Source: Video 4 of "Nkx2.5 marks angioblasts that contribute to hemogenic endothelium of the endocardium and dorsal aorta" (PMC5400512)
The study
The authors electroporate fluorescent enhancer reporters into cultured chick embryos, alongside genetic lineage tracing in mice, to study where early heart, vessel and blood progenitors are and what becomes of them.

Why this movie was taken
It follows two reporters together in one live chick embryo, electroporated at stage 3, cultured ex ovo overnight and filmed from about stage 6 to stage 11. Green (GFP) is Hb-en, a hemangioblast enhancer from the chick Cerberus gene, previously reported to mark yolk sac blood islands and migratory angioblasts. Red (RFP) is Nkx2-5-en, a 513 bp mouse Nkx2-5 cardiac enhancer. Yellow means both signals overlap. Electroporation is mosaic, so not every cell carries the reporters. It is a single panel of merged green and red, without brightfield. Printed labels: nt, neural tube; cc, cardiac crescent; lpm, lateral plate mesoderm; ee, extraembryonic tissue. No clock or scale bar is visible in the frames supplied; the frame interval is not given. The last frame is almost black.

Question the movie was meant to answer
Where are cells carrying one or both reporters, and do their positions change as the embryo develops?

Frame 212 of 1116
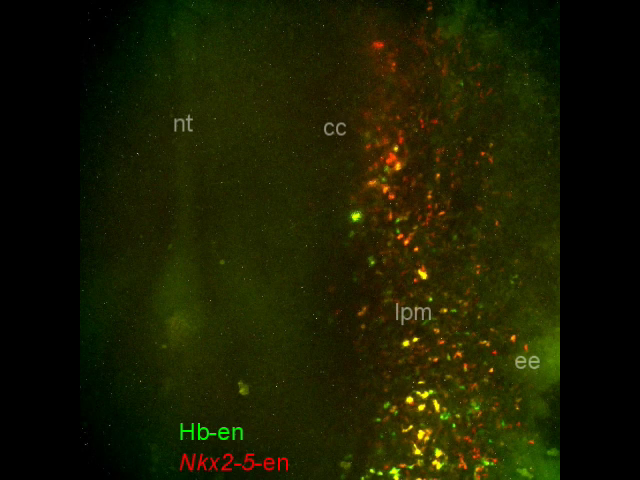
The embryo is laying out its heart and its first vessels and blood from mesoderm that left the primitive streak. In chick embryos generally, cardiac precursors settle in bilateral anterior fields that later fold to the midline and fuse into the heart tube, while angioblasts migrate and assemble into vessels, and more lateral extraembryonic mesoderm forms blood islands. The two enhancers test whether these fates are already separate: Nkx2-5-en reports a cardiac programme, Hb-en a hemangioblast one, and a cell with both may be a progenitor not yet confined to either. Filming will show whether such cells stay put or move.

At this point the reporter-positive cells are still scattered individuals in a broad band lateral to an almost unlabelled midline, with no heart tube or vessel network visible, which fits an early stage. Anteriorly, in the cardiac crescent, most cells show Nkx2-5-en alone or predominantly, with a few Hb-en cells among them. Posteriorly, the lateral plate holds many more strongly double-positive cells, intermingled with single-positive ones and extending toward extraembryonic tissue. So Nkx2-5-en activity already reaches well beyond the crescent. Mosaic delivery means unlabelled cells are uninformative, and overlap in a merged view could include stacked cells. The diffuse midline glow is probably autofluorescence, perhaps near the node.

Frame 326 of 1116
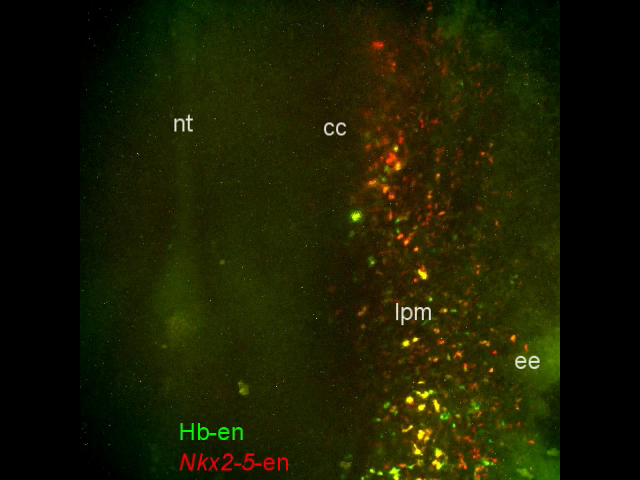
The embryo shows no biological change over this interval. Every reporter-positive cell that can be followed, from the Nkx2-5-en cells of the cardiac crescent to the double-positive clusters of the posterior lateral plate, keeps the same position, outline and balance of the two signals. Living mesoderm would be expected to show at least some jostling, tissue stretching or drift in reporter level, so this is probably one time point held still while the anatomical labels brighten. The stillness therefore cannot be taken as evidence that these progenitors are stationary or that their enhancer activity is stable.

The held view does fix a starting map for judging later movement: mostly Nkx2-5-en cells beside the crescent, and mixed single- and double-positive cells in the lateral plate, extending toward extraembryonic tissue. Whether the double-positive cells stay there, move, or lose one signal remains open.

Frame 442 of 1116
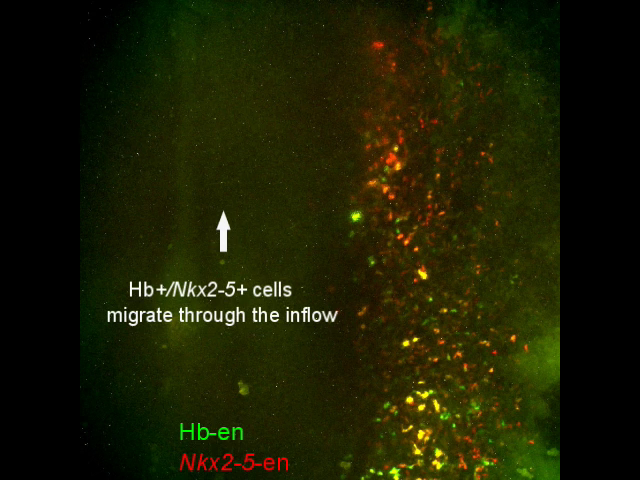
The embryo still shows no biological change: the Nkx2-5-en cells beside the cardiac crescent and the double-positive cells of the posterior lateral plate keep their positions and signal balance, which supports the earlier reading that one time point is being held. The authors' caption now states that double-positive cells migrate through the inflow, with an arrow pointing anteriorly, but no cell has yet been seen to do so.

In chick embryos generally, the inflow is the posterior end of the forming heart tube, where the bilateral heart fields join and the future veins connect, so lateral plate cells could enter the heart there. If the caption is right, double-positive cells should advance anteriorly and medially relative to their neighbours. If whole neighbourhoods shift together, folding and elongation of the tissue could carry them passively. New overlap appearing in stationary cells would instead suggest changing enhancer activity.

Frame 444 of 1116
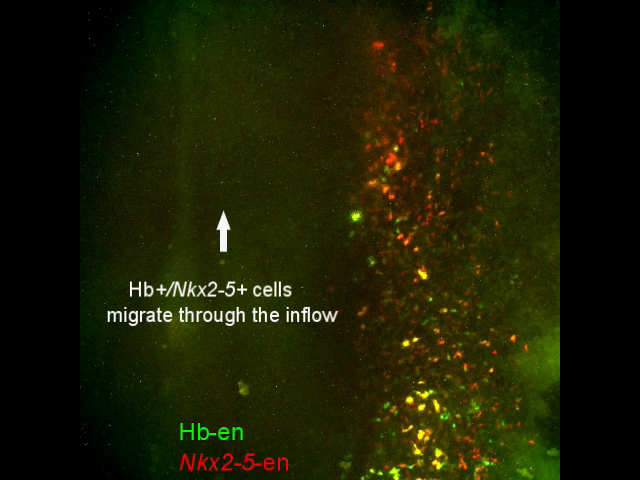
The embryo shows no biological change over these two frames: the Nkx2-5-en cells beside the cardiac crescent, the bright cell at the medial edge of the labelled band and the double-positive clusters of the posterior lateral plate all keep their places, outlines and signal balance. That bright medial cell is Hb-en-rich but also carries clear Nkx2-5-en, about 0.7 of its Hb-en level, so a double-positive cell already lies against the heart field. Because the same time point still appears to be held under the caption, this says nothing about whether the progenitors are motile, and the stated migration through the inflow remains the authors' claim, not yet something seen here.

The useful landmarks for testing it are this medial cell and the double-positive cells lying between the posterior clusters and the crescent. If they are already en route to the inflow, they should gain ground on their single-positive neighbours once development resumes; if they only keep pace with them, tissue movement would be the simpler explanation.

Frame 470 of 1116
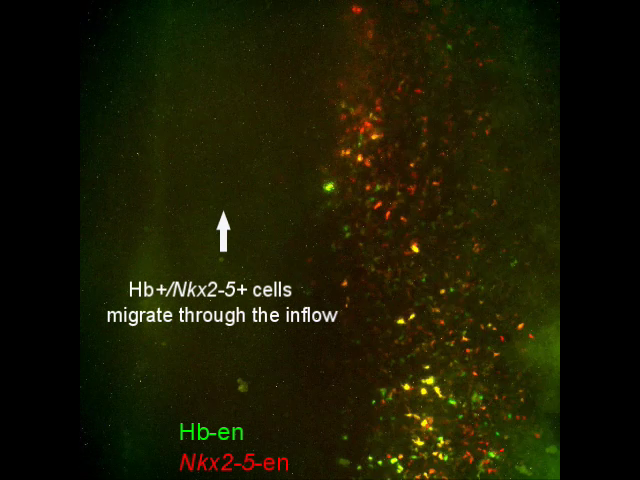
Development has resumed, confirming that the earlier stillness was a held time point, and the labelled mesoderm now moves anteriorly as a connected sheet. The Nkx2-5-en cells beside the crescent, the bright double-positive, Hb-en-rich cell at their medial edge and the double-positive cells further back all advance, keeping roughly their order. Anterior cells move about two to three times as far as the posterior clusters, so the intervening tissue lengthens; whole-embryo drift could add to the motion but would not by itself produce this gradient.

The posterior double-positive cells therefore do not gain on the Nkx2-5-en cells ahead of them, which favours passive carriage, probably by axis elongation and early foregut folding, over selective migration. Small changes in spacing, as around the bright double-positive cell midway along the band, leave room for some individual motility. The crescent-side cells shift toward the embryo's other side, but the faint midline shifts similarly, so convergence on it is not yet shown. No cell has visibly entered an inflow.

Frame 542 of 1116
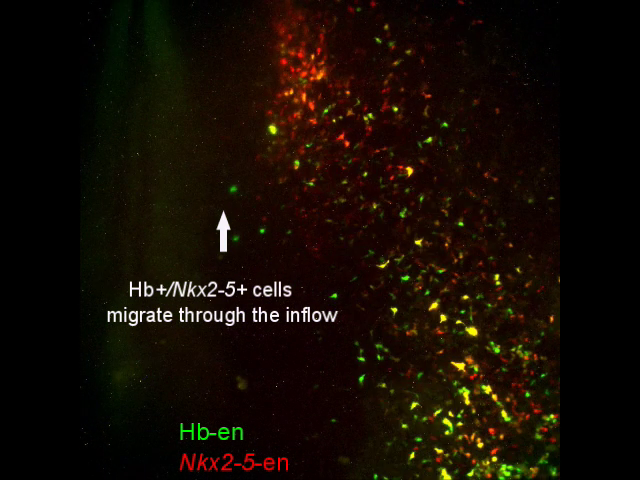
The heart-forming mesoderm is moving anteriorly and medially while the posterior lateral plate moves anteriorly and slightly laterally, so the labelled sheet shears. The Nkx2-5-en cells near the crescent form a denser, brighter group closer to the faint midline, now probably resolving into neural folds. This makes convergence more convincing, as expected if a bilateral heart field is folding inward.

The earlier anterior-to-posterior speed gradient has not persisted: the bright double-positive cell midway along the band and cells behind it now advance slightly further than the crescent group. Because nearby Nkx2-5-en cells advance almost as far, tissue movement still explains most of this; passage through an inflow is not shown.

Hb-en single-positive cells become more conspicuous lateral to the crescent, many elongated and changing spacing, probably as motile angioblasts. Near the midline, three others brighten gradually while drifting with the tissue, suggesting reporter build-up there rather than arrival from the lateral plate, although the falling background also improves their visibility.

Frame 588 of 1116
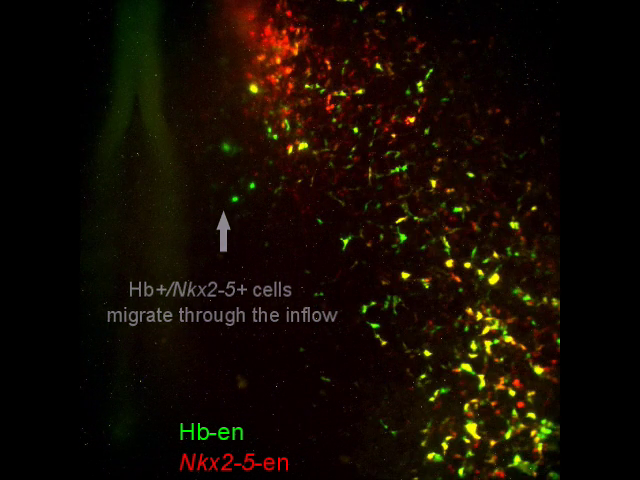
The embryo is closing its neural tube while the heart field folds inward. The neural folds now meet anteriorly and diverge posteriorly; their junction extends backward as neighbouring mesoderm moves forward, so this is real zippering rather than drift. Beside them, Nkx2-5-en cells continue anteriorly and medially, and a growing blurred glow on their medial side is probably myocardium folding out of focus into the early heart tube.

Posterior double-positive cells still advance anteriorly but slightly laterally, largely keeping their order, so inflow entry is not shown. Two bright double-positive cells become conspicuous at the crescent group's posterior edge, through unseen arrival, reporter build-up or a change in focus.

Hb-en cells are remodelling: one medial cell stretches, then becomes branched, and others behind it form a short chain, consistent with angioblasts building vessel cords. The bright double-positive cell at the crescent's medial edge moves in step with the Nkx2-5-en cells beside it and keeps the same balance of the two reporters, so it is being carried inward with the folding heart field without an evident change in enhancer activity.

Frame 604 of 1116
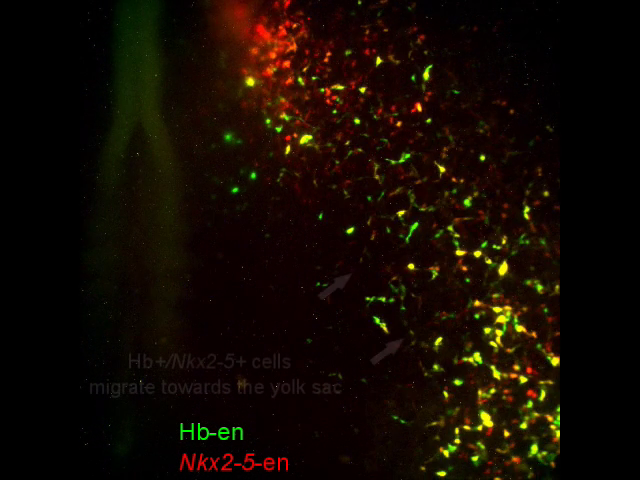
The labelled mesoderm is now diverging: the posterior lateral plate moves outward toward the yolk sac side about as much as anteriorly, while the bright medial cell by the crescent moves anteriorly and slightly inward. The midline holds its place, so embryo drift alone cannot explain this. A newly appearing caption says double-positive cells migrate toward the yolk sac, and their direction fits. However, nearby cells with only Nkx2-5-en move just as far the same way, so probably the whole sheet is spreading, with selective migration unproven.

Within that sheet, cells also change shape individually. The branched Hb-en cell medially pulls in and rounds up, an Hb-en chain behind it rearranges into two short cords, and posterior double-positive cells become more joined in a network-like line. This is consistent with angioblasts forming a vascular plexus, though contact could be overlap in projection.

The neural folds' junction jumps backward against the anteriorly moving mesoderm, so zippering continues briskly.

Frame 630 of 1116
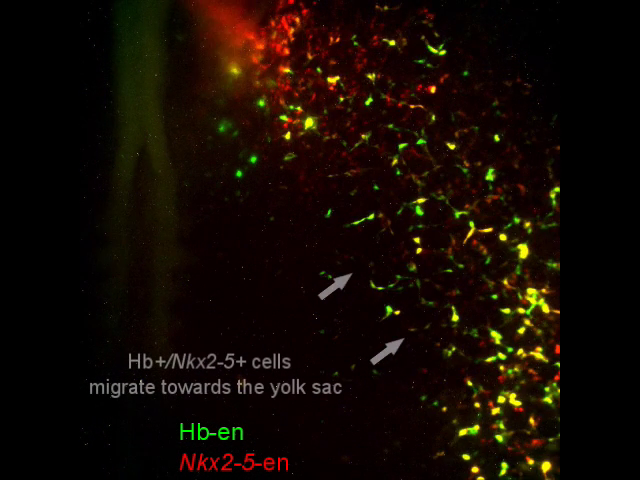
The heart field keeps folding inward while the posterior lateral plate spreads toward the yolk sac. Beside the crescent, the bright medial double-positive cell moves anteriorly and inward, then blurs quickly at the posterior edge of a widening Nkx2-5-en glow, as expected if it is folding out of the focal plane together with forming myocardium. It is the first double-positive cell seen to pass into the heart-forming mass, but its Nkx2-5-en neighbours move with it. Posterior double-positive clusters now move further outward than anteriorly, but a neighbouring Nkx2-5-en-only pair goes about as far, so spreading of the whole sheet still suffices.

Within that sheet, a double-positive body separates into two rounded ones, by division or by two crowded cells parting. Another double-positive cell extends long processes into a Y shape, a medial Hb-en-rich cell stretches into a spindle, and the beaded Hb-en chain draws out into a smoother curved cord, consistent with angioblasts assembling vessels.

The neural folds draw together and their junction extends further back. Beside them, evenly spaced blocks become faintly visible, showing that paraxial mesoderm is segmenting into somites.

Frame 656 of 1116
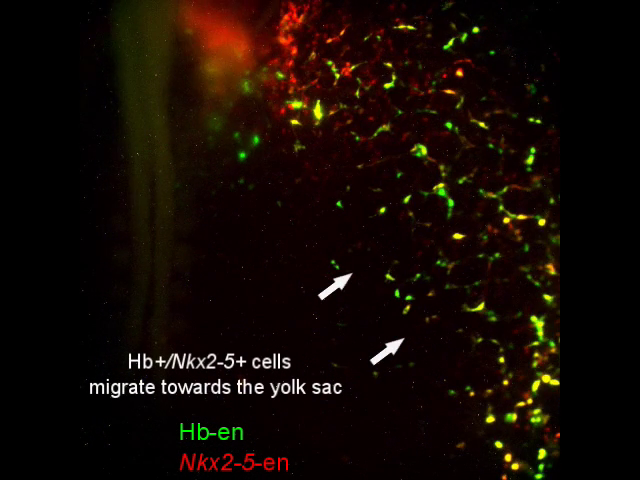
The heart field and the yolk sac-side mesoderm continue to part. Nkx2-5-en glow beside the neural tube, probably folding myocardium, gathers into a compact blurred mass separated by a darker gap from Nkx2-5-en cells still in focus. The medial double-positive cell remains traceable as a blurred spot in the posterior part of this mass and travels with it toward the neural tube. An Hb-en-rich cell reaches the mass's posterior edge and blurs; it may be joining the inflow, but could lie at another depth.

Posterior double-positive cells move mainly outward, some leaving the field. They outpace a slight midline shift in the same direction, but a mainly Nkx2-5-en cell farther forward moves similarly, so sheet spreading remains sufficient.

Vessel-like contacts prove reversible. The Y-shaped double-positive cell joins Hb-en neighbours in an arc around an unlabelled space, while the medial cord breaks up and a branched Hb-en-rich cell or cluster abruptly separates into small bodies, by division, detachment or fragmentation. Double-positive bodies that had parted come together again, so no division is established.

The neural folds draw nearly together far posteriorly, leaving a narrow slit, and at least four regularly spaced somites now flank the tube on the labelled side.

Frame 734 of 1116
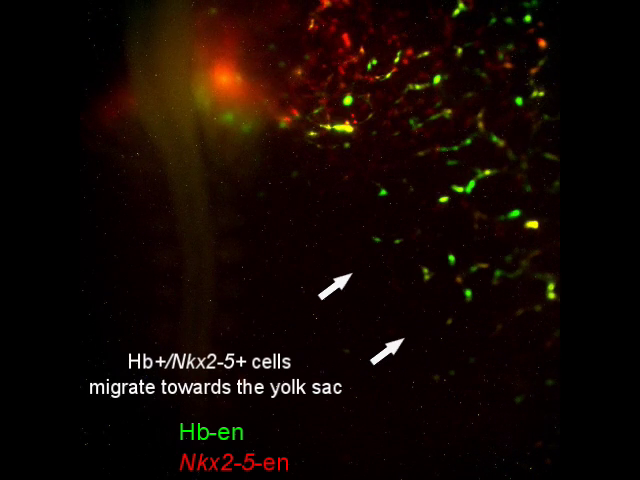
The heart is assembling at the midline, and a double-positive cell is now inside it. The cell that blurred into the Nkx2-5-en mass sharpens again as a bright spot carrying both signals, joined by a second spot, and moves with the condensing mass beside the neural tube. It began at the medial edge of the crescent rather than in the posterior lateral plate, so it was probably folded in with the heart field; whether it lies in the wall or the lumen is unresolved. A second Nkx2-5-en patch appears across the midline, probably the opposite heart primordium or the fused tube's far side, perhaps partly brought into view as the axis shifts and bends.

Three Hb-en cells behind the heart move forward as the Nkx2-5-en mass moves back, meeting at its posterior edge before blurring. They are Hb-en only and lie beside the neural tube, where the authors' Hb-en-only movie labels the dorsal aortae, so they could be aortic cells beneath or above the heart rather than cells entering its inflow. Laterally, the bright double-positive cell rounds, then sends a long process toward the heart beside other aligned cords, probably early inflow vessels.

Posterior double-positive clusters leave the field outward. Much of this matches the axis shift, though more lateral cells outpace it, so tissue still spreads. The neural slit is no longer visible, suggesting closure here.

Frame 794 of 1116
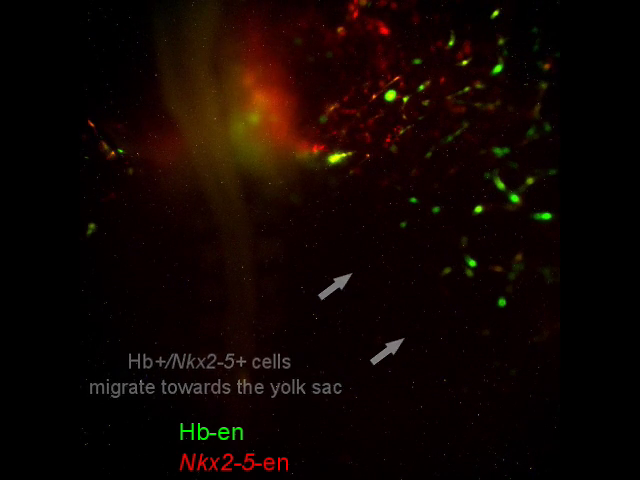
The heart is lengthening at its posterior end and drawing in the tissue beside it. The compact Nkx2-5-en focus spreads into a band slanting back and outward, probably fused myocardium plus one inflow limb, with early looping another possibility. Double-positive and Hb-en spots lie within or over this blurred mass, as future endocardium might, though depth remains unresolved.

The bright double-positive cell lateral to the heart retracts its long process, so that was not a stable vessel, and separates from a smaller body that fades. It then closes on the inflow-side Nkx2-5-en cells: its distance from the midline falls by about a third, while a rounded Hb-en-rich neighbour keeps or slightly increases its own. Double-positive cells as a group also lag slightly inward of nearby cells, so this cell's approach to the inflow is not simply the axis shift. The heart also advances toward it, however, and entry is unseen.

Farther out, a branched Hb-en assembly forms and partly separates, while slender cells align toward the inflow. Posterior cells move outward no faster than the shifting axis, so this interval adds no evidence for yolk sac migration. The shift also brings labelled cells from the opposite side into view.

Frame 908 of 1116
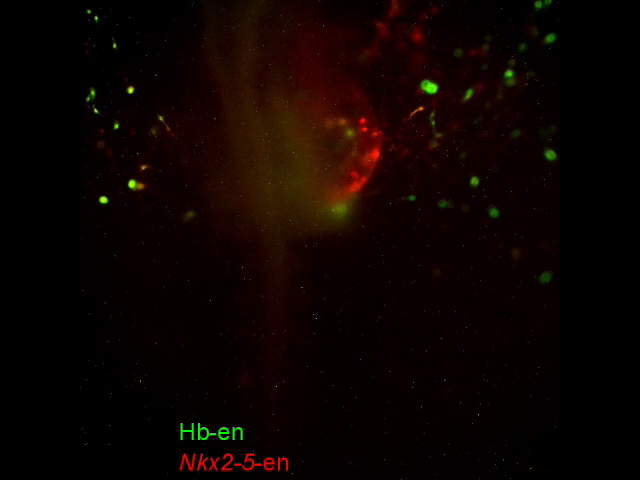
The heart tube is bulging to one side, probably beginning to loop; in chick embryos generally the loop goes to the right. Its outer edge moves away from the neural tube about twice as far as the axis shifts, and Nkx2-5-en cells sharpen into focus along this convex rim, as expected of myocardium in the outer curvature. The slanting Nkx2-5-en band I favoured as an inflow limb therefore now looks mostly like this bulging wall. A few double-positive or Hb-en-rich cells lie inside the rim across a darker gap, where endocardium would be, though depth is unresolved.

The bright double-positive cell rounds up, contacts the rim's posterior edge, then stays there and blurs as the heart extends backward, still showing both reporters. It hardly shares the axis's outward shift and so ends about a third closer to the midline, while the Hb-en-rich neighbour keeps its distance. This is clear evidence for a double-positive cell joining the inflow region, although the advancing heart may have gathered it up.

The Hb-en-rich neighbour outside the heart loses most of its Nkx2-5-en signal while Hb-en stays bright; the inflow cell keeps its own until it blurs, so general bleaching does not explain this. The neighbour alternates between one body and two, so division is unproven. Laterally, cords fade and many Hb-en cells look rounder, through remodelling, blood-cell rounding or defocus.

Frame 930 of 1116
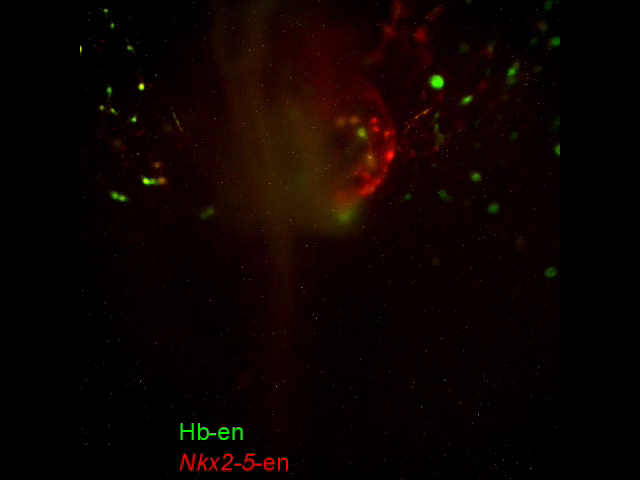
The looping heart tube now resolves as two layers. The Nkx2-5-en rim, probably myocardium, is lined by double-positive or Hb-en-rich cells across a narrow darker gap. This inner arc sharpens and gains a spot midway along it, as expected of endocardium separated by cardiac jelly, though it may simply be coming into focus. If these cells are endocardial, they need not have come through the inflow: in quail, live imaging traced endocardial precursors to a medial field that enters at the arterial end (PMC5715676). Inner cells and rim move outward together, slightly more than the axis, so the bulge is now growing only modestly.

The blurred patch at the heart's posterior edge is the double-positive cell that joined it, still carrying both signals. It shifts backward with the heart while lateral cells drift forward, so it travels with the inflow. That supports incorporation, not how it got there. Just lateral, a short double-positive spindle lengthens into a thin strand pointing at the rim. The heart is approaching it, so pulling does not explain this; it is probably an endothelial cell extending.

The bilobed Hb-en-rich neighbour becomes one sphere again, still not a proven division. Across the midline, a rounded Hb-en cell becomes elongated and two-lobed, so rounding there is not a permanent fate.

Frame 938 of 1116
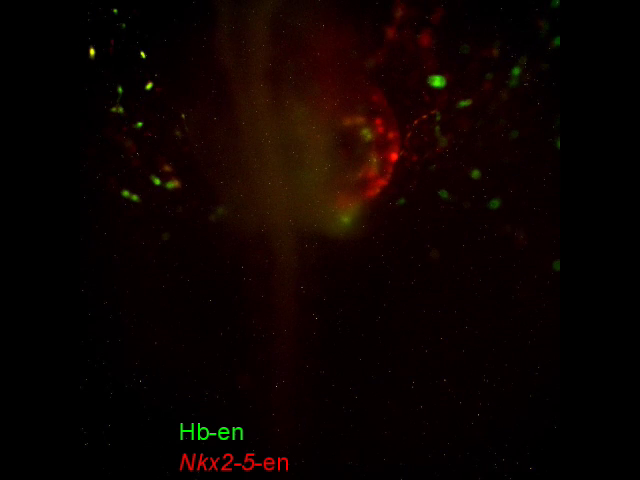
Tissue on both sides is closing on the heart. Across the midline, Hb-en and double-positive cells move inward together, about twice as far as the axis shifts. That favours the whole sheet being drawn in, probably by continuing foregut and body-wall folding, over independent migration. A blurred Hb-en-rich patch there nears the heart's posterior end while fading, perhaps sinking toward the inflow on that side, but entry is unseen.

On the bulging side, the Nkx2-5-en rim and its inner lining move outward with the axis, while most lateral cells gain little ground. One small Hb-en cell instead moves medially and backward toward the inflow past nearly stationary neighbours, a modest sign of individual motility. The double-positive strand becomes longer and beaded, its tip close to the rim.

Vessel contacts remain labile: across the midline, a double-positive spindle shortens and fades, and an elongated Hb-en body resolves into two, through division or separation of touching cells. The bright Hb-en sphere becomes bilobed again, so that shape still does not establish division.

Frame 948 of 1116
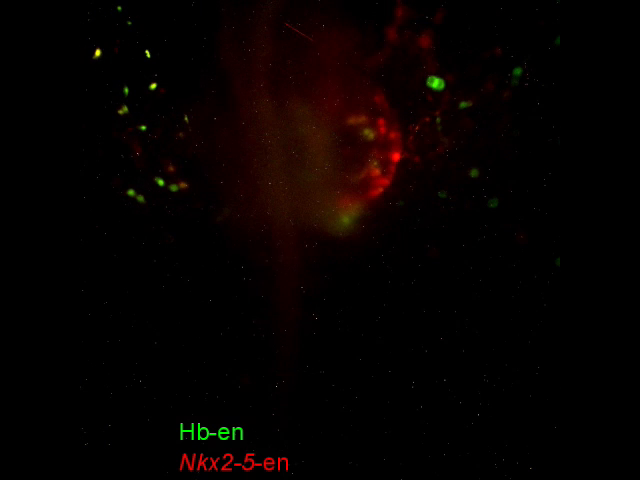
Mesoderm on both sides makes one more small step toward the heart, after which the embryo appears held still. Across the midline, double-positive and Hb-en cells move inward almost as one, roughly twice as far as the axis and Nkx2-5-en rim shift. Laterally, Hb-en cells move slightly the other way, narrowing their gap to the rim. This supports continuing body-wall and foregut folding, with no clear selective migration in this step.

Within the folding sheet, endothelial-like cells still remake contacts. Across the midline, a thin Hb-en process bridging two bodies disappears as the lower body compacts, probably by retraction, and an Hb-en cell separates slightly from its double-positive neighbour. The bright Hb-en sphere now resolves as two touching bodies, but its earlier reversals keep division unproven. The blurred double-positive cell behind the heart holds its place at the inflow.

At the end the faint background and the weakest cells drop out in a single frame while the brightest cells keep their level and position, so this is a change of display contrast, not enhancers switching off.

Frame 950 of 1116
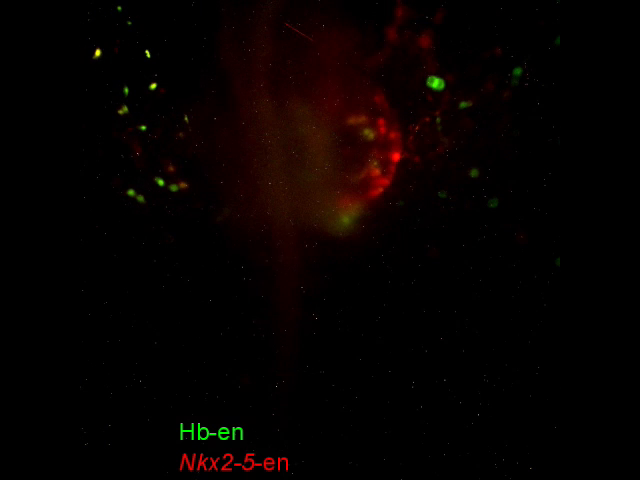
The embryo shows no biological change over these two frames. The Nkx2-5-en rim of the heart, the double-positive or Hb-en-rich cells inside it, the blurred double-positive cell at the inflow and the scattered cells on both sides all keep their positions, shapes and signal balance. Even the background specks stay the same, so this is probably the last time point held still, and it says nothing about whether folding or migration has stopped.

The held view serves as an endpoint map. Nkx2-5-en-only cells dominate the outer wall, probably myocardium, while cells with Hb-en activity lie inside it, where endocardium would form, and at the inflow. Double-positive cells also remain outside the heart, especially across the midline, so carrying both signals does not by itself mean a cell has joined the heart. Active migration into the inflow or toward the yolk sac remains unseparated from carriage by moving tissue.

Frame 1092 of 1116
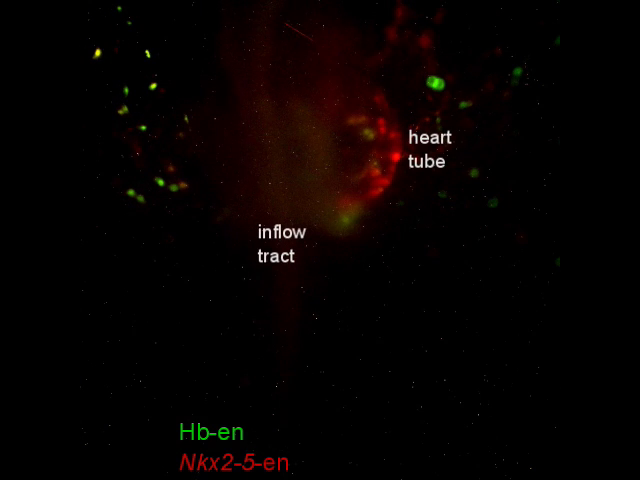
The embryo shows no biological change over this interval. The Nkx2-5-en rim, the double-positive or Hb-en-rich cells inside it, the blurred double-positive patch at its posterior end and the cells on both sides keep their places, shapes and signal balance, so this is still the held last time point. The thin strand beside the rim is partly covered by a new label, not retracted.

The authors' labels support the anatomy inferred so far: they name the bulging Nkx2-5-en structure heart tube and place the inflow tract at its posterior end, near the double-positive patch. The lateral cell that closed on the heart has therefore ended at the inflow, and other cells with Hb-en activity lie in or over the tube. Calling the inner ones endocardium remains a guess without depth or an endothelial marker, and the labels cannot show whether cells migrated there or were carried by folding.

